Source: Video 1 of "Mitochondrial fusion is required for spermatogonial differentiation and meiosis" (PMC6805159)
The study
The authors delete the mitochondrial fusion genes Mfn1, Mfn2 or both from the mouse male germline with Stra8-Cre, and examine the stages of sperm development and the sperm themselves.

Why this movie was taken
It is the control in a set of three sperm movies, the other two being from Mfn1 and Mfn2 single mutants. Sperm are from an adult (postnatal day 56) S8::Control mouse, which carries Stra8-Cre and one floxed plus one normal copy of each gene. The epididymis was minced in PBS, sperm swam out at 37°C for 20 min, and the fresh suspension was filmed in a glass-bottom dish on a confocal microscope. The mice carry mito-Dendra2, a fluorescent protein in the mitochondrial matrix switched on by Cre in germ cells; the caption does not name the green signal, but it is presumably this. In mature sperm the paper describes it as a rod-like signal in the midpiece; heads and tails are not labelled. Single panel, one frame per second for 10 s; no scale bar is given.

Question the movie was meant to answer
Do the control sperm move, and if so, how and how many of them?

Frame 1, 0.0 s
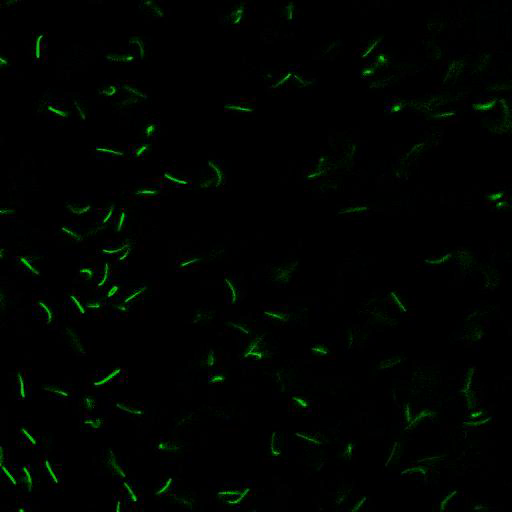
Each rod is the midpiece of one sperm, presumably lit by mito-Dendra2 in the mitochondrial matrix; the head in front and the longer principal piece behind are unlabelled. In mammalian sperm, mitochondria wrap helically around the axoneme and outer dense fibres here. Axonemal dyneins burn ATP to slide microtubule doublets, and regulated sliding bends the flagellum. The mitochondrial sheath supplies ATP by respiration, while in mouse sperm much of the ATP for the tail comes from glycolysis in the principal piece.

The experiment asks whether losing mitofusins during spermatogenesis leaves sperm unable to swim. These controls keep one working copy of Mfn1 and Mfn2, so they set the baseline.

The suspension holds many separate sperm, and most in-focus midpieces carry label along an unbroken rod, so the germ cells evidently assembled continuous sheaths. Many midpieces are straight, others bow smoothly, and a few hook sharply or fold into a small loop. The gentle curves could be flagellar bends caught mid-beat, but a resting tail can also be curved. Short or faint rods are probably tilted or out of focus, though movement during the scan could also smear them. Motility cannot be judged yet: it needs midpieces that change shape or position in later frames.

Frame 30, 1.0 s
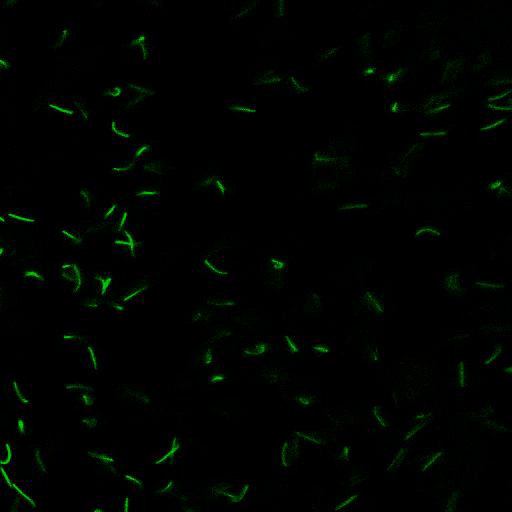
Many of these control sperm are motile: within one second, numerous midpieces have left their places and others have appeared where there were none, including from the large, bright group in focus at the start. Neighbours that kept their position and angle, some almost exactly, rule out stage drift or a shared current as the main cause. Active flagellar beating is the likely driver, with dynein-driven bends pushing cells forward and sometimes out of the focal plane.

Other sperm seem to change curvature or angle near the same spot, as if beating while held by the head or tail, though a newcomer could replace a departing cell. At least one hooked midpiece stays hooked in place, so its bend looks fixed rather than a beat phase.

Mouse sperm typically beat several times per second and can travel more than a midpiece length in that time, so this frame rate cannot give beat frequency or reliable individual paths. The motile fraction is substantial but not yet countable.

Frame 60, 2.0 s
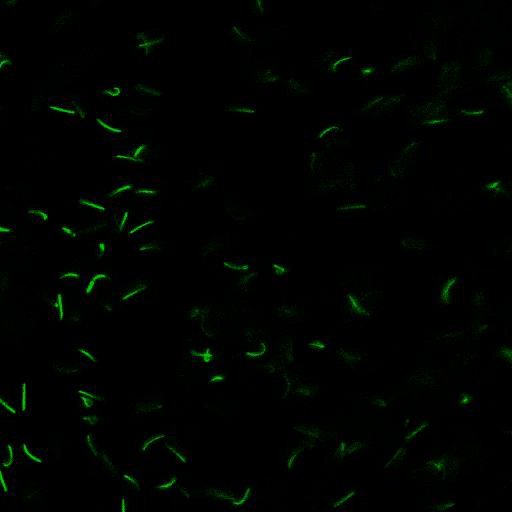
Many control sperm keep swimming through a second interval, so the motion is sustained rather than a brief disturbance from loading the dish. The tangle of crossing midpieces in the dense group has dispersed, and a single straight midpiece now lies beside its former site. Elsewhere in that group, gently arched midpieces occupy places that were empty. Some of the new arches are probably flagellar bends caught mid-beat.

A second population is clearer now: about a dozen midpieces hold almost the same place, angle and curvature, including the small fixed hook. These cells may be immotile or stuck to the glass, and an unlabelled distal tail could still be beating. Several are as bright as the newcomers, so the matrix label shows that mitochondria are present but does not report their ATP output.

One midpiece has tilted beside a small folded one that stayed put, which would fit pivoting by a tethered cell, though replacement remains possible.

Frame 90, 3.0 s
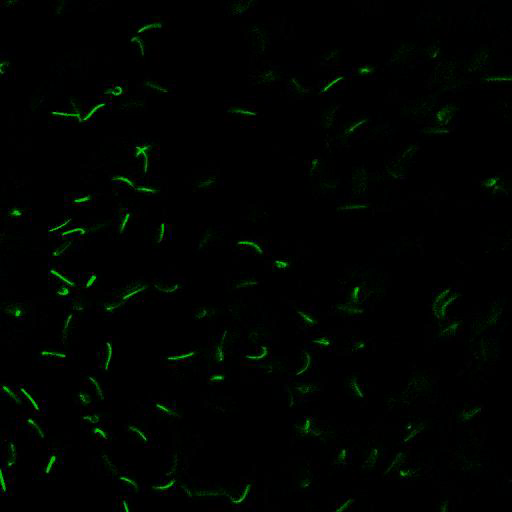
Motile control sperm are still swimming vigorously in a third interval, with little sign of tiring or a shared direction. In the dense group, most midpieces again occupy new places, while a few keep the same position and angle. One straight midpiece has held its pose as fainter neighbours appear beside it, so whatever moved them did not carry it along, which again argues against bulk flow.

Bending shows more directly now: one newly placed midpiece is S-shaped, with opposite curves along its length, as expected if dynein activity alternates between sides of the axoneme as bends travel tailward.

The large hook persists, but a midpiece with a sharply hooked end now lies at a new site. A sharp bend therefore need not mean immobility, although whether this cell swam or drifted there is unclear. The midpiece beside the small folded one is steeper again, which strengthens the case for pivoting but does not exclude replacement.

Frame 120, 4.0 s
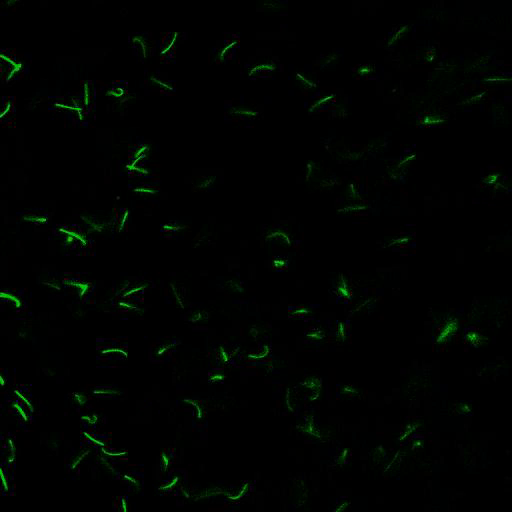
Motile control sperm keep beating and relocating, so the turnover seen earlier continues for a fourth second. The S-shaped midpiece has gone from its site while the straight one touching it has barely moved. That fits the S-bend being part of an active beat, with the cell swimming on or leaving focus.

One arched midpiece has disappeared, and a similar arch lies about one midpiece length away. This could be a single sperm making modest net progress, but one frame per second cannot prove identity. Elsewhere, a nearly upright midpiece gives way to an arched one across the same spot, by turning or replacement.

The stationary group now looks larger than the dozen I counted: at least fifteen midpieces, including the large hook and the small folded one, keep their place and pose. They are still outnumbered by sites that changed, so most in-focus cells appear to move, although swimmers crossing the plane bias this count.

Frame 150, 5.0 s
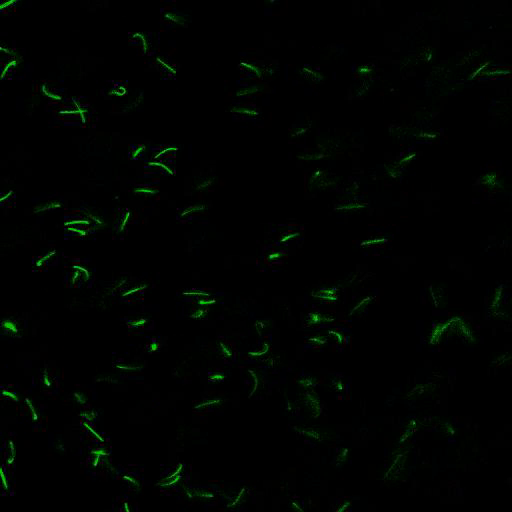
Motile control sperm keep swimming through a fifth second with no sign of slowing. In the dense group, two midpieces that formed a V are gone, while the short one beside them holds its place. Two arched midpieces now lie within about a midpiece length, perhaps the same pair swimming on. Nearby, a strongly arched midpiece gives way to a straighter, tilted one across nearly the same spot, consistent with a bend passing along the tail, though replacement is possible.

One midpiece now appears as a compact bright spot, probably seen nearly end-on, as expected if sperm also swim up or down through the thin optical section.

The tight loop and many straight midpieces again hold their pose. A small folded midpiece also keeps its place and outline but has dimmed and blurred, while the straight midpiece beside it now lies closer and steeper. The folded cell has therefore probably tilted or sunk slightly out of focus rather than swum away, perhaps nudged by that neighbour or its unlabelled tail.

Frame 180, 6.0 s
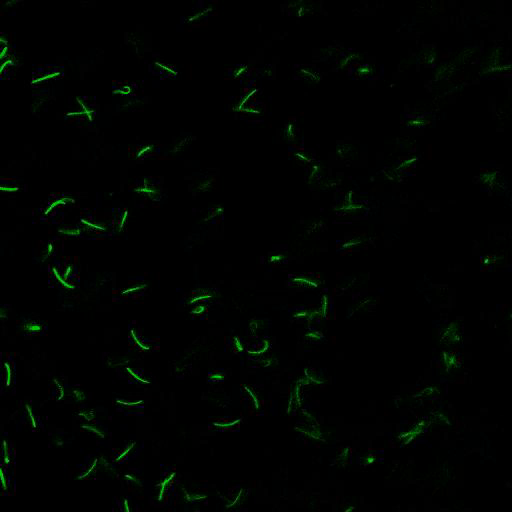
Motile control sperm keep swimming through a sixth second. Two facing arched midpieces have left their site, with only a faint rod nearby, while three full-length bowed midpieces now lie in the dense group. The compact, end-on spot has gone and one of the bowed midpieces lies close by, which would fit a cell tipping into the optical section, though a newcomer is equally possible.

The pose-holding cells are not all anchored. The tight loop and a nearby crossed pair keep their shapes but shift slightly in the same direction, by about a quarter of a midpiece length, while other straight midpieces and the large hook stay put. A weak local current, probably stirred by swimmers, or a push from unlabelled tails could carry them passively. The folded midpiece that dimmed last time is still blurred at its site. A different small looped midpiece, dim or blurred until now, is sharp in almost the same place, so it more likely rose into focus than swam in.

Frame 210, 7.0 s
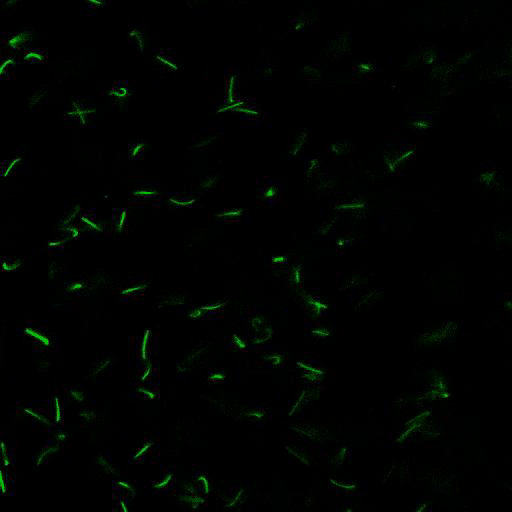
Motile control sperm keep swimming through a seventh second, and bending is the clearest feature of this interval. The three bowed midpieces that were stacked in the dense group have given way, in nearly the same area, to one almost upright midpiece, a short curved one and one with a bent end. The three cells may have turned and passed new bends along their tails, although replacement is possible. Another bowed midpiece and its short neighbour have both left. A short, bright midpiece has become a full-length rod at nearly the same site, as if the cell had tipped into the optical section.

The large hook, which I had counted as stationary, has now shifted by about half its length and faded while keeping its curve, so it was not firmly anchored. The tight loop and crossed pair have moved back the way they came, undoing most of the last second's shift, while several straight midpieces stay put. Their shared sway probably comes from local fluid motion stirred by nearby swimmers, which carries unattached, apparently immotile cells to and fro; a steady whole-field flow would not reverse or spare their neighbours.

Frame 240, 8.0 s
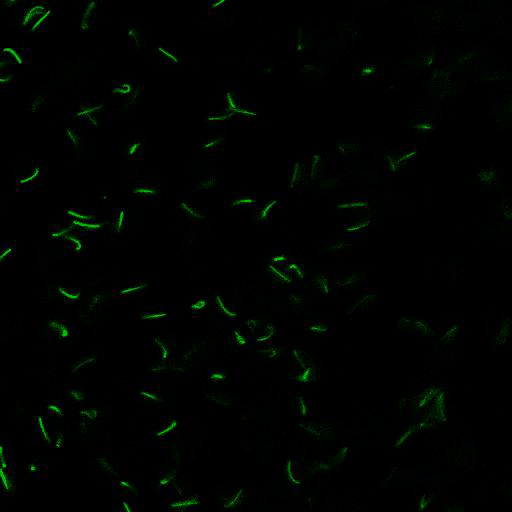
Motile control sperm keep swimming through an eighth second, and beating in place is easier to separate from travel. In the dense group, the midpiece with a bent end is now almost straight at the same site, as if dynein sliding had carried that bend through while the cell made little headway. The upright midpiece and the short curved one have left, and a kinked midpiece and a straight, nearly horizontal one lie nearby. A short, bright midpiece has become a full-length arch close by, again consistent with a cell tipping into the optical section.

Three midpieces meet at one point. One has kept its place and angle since the start, and the other two, which reached it only in the last two seconds, seem to swing around the junction. Brief sticking of heads or tails would explain this, but two swimmers crossing a still cell would look the same.

Several straight midpieces and the large hook hold position. The tight loop and the crossed pair sway forward again together, the pair further than the loop. The pair also turns, so shared fluid motion does not account for all of its movement.

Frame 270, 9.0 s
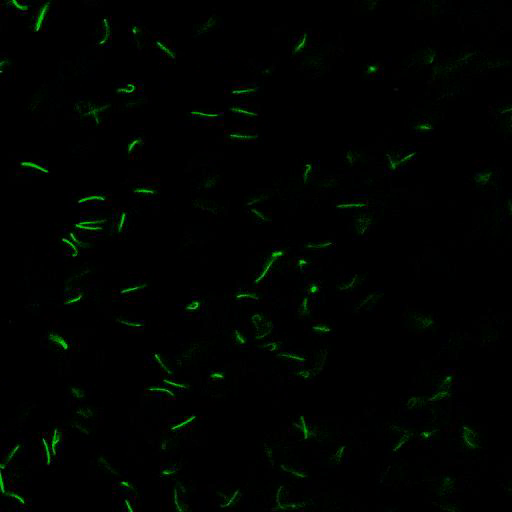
Motile control sperm keep swimming through a ninth second, so movement has been sustained with no visible slowing. One midpiece now lies further along its own axis at the same angle, less than its length away, the clearest hint so far of forward travel, though it may be another cell. A bowed midpiece gives way nearby to one bowed the opposite way, which would fit a reversed beat or a turn. In the dense group, the upper cells have rearranged while the one with a hooked end shifts only slightly and keeps its hook.

The three midpieces that met at one point were probably just crossing: their junction is gone, and four separate midpieces now lie there, one of them the still cell in its earlier pose.

The tight loop drifts slightly again, and the crossed pair blurs, probably tilting out of focus. At least ten others, mostly straight, plus the small looped one, barely move. In this last interval, as in the earlier ones, about 60% of in-focus midpieces lose their place or pose and about 40% keep it. Most in-focus controls therefore appear motile, with an immotile or attached minority, but swimmers entering and leaving the focal plane keep this from being an exact motile fraction.

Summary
Control sperm swim when axonemal dyneins slide microtubule doublets and regulated sliding sends bends along the flagellum. The visible part is the midpiece, where mitochondria wrap the axoneme and presumably carry mito-Dendra2. At 0 s most in-focus midpieces were unbroken rods, consistent with well-assembled sheaths. From 1 s many had left their sites and others had appeared, and this turnover continued in every interval to 9 s without visible slowing: about 60% of in-focus midpieces lost their place or pose each second. Still neighbours rule out whole-field flow as its main cause. Changing curvature, an S-bend at 3 s and an apparent straightening at 8 s fit active beating, although cell replacement is often possible.

A minority, mostly straight midpieces, barely moved throughout, so they were probably immotile or stuck to the glass. Others moved without changing shape, probably passively. The tight loop crept sideways by most of a midpiece length over 9 s, and from 5 to 8 s it swayed forward, back and forward again with a nearby crossed pair; the large hook shifted at 7 s. Three midpieces that met at 7–8 s had separated by 9 s, so they were probably only crossing a still cell.

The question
Control sperm do move. Most in-focus cells appear motile, with vigorous relocation in no shared direction and probable bending. About 40% keep their pose over any one second, and roughly 15 midpieces, about one in five of those first visible, can be followed near the same site for the whole movie. The 0, 2, 5, 7 and 9 s frames show this: most sites change while the same few rods persist.

The movie answers clearly that they move, but only partly how and how many. Mouse sperm beat roughly 3–9 times per second, depending on the medium (PMC4354980), so one frame per second is too slow for beat frequency, speed or secure paths; heads and principal pieces are unseen, and cells cross the focal plane. Forward swimming is likely, but the exact motile and progressive fractions remain unknown. The turnover resembles the 61% motile sperm reported for control mice in another Stra8-Cre study (PMC6066314), though the measures differ. In the companion movies, measured the same way, about 99% of labelled midpieces in the Mfn1 mutant and 90% in the Mfn2 mutant keep their pose each second. Control sperm are thus far more mobile in these single recordings.

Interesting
1. Some midpieces stay hooked or looped, notably the tight loop. This could reflect faulty volume regulation, since swollen sperm coil or angulate their tails (PMC6066314), a retained cytoplasmic droplet or handling in PBS. I am confident the loop's shape persists, but not of its cause. Compare media of different osmolality, with transmitted light and droplet and annulus markers.

2. Still midpieces are as bright as the changing ones, so matrix label does not predict movement. Still cells could be de-energised, damaged or merely attached. I am fairly sure of the overlap, though focus affects brightness. Combine fast tail imaging with a membrane-potential dye and a viability dye, on non-adhesive glass.

3. Swimming lasts throughout in a PBS-prepared suspension. If the buffer lacked added fuel, sperm may be using internal reserves or substrates from epididymal fluid. The persistence is clear over nine seconds, but the fuel is a guess. Wash the sperm, supply glucose, pyruvate or neither, and inhibit glycolysis or respiration while recording motility for longer.

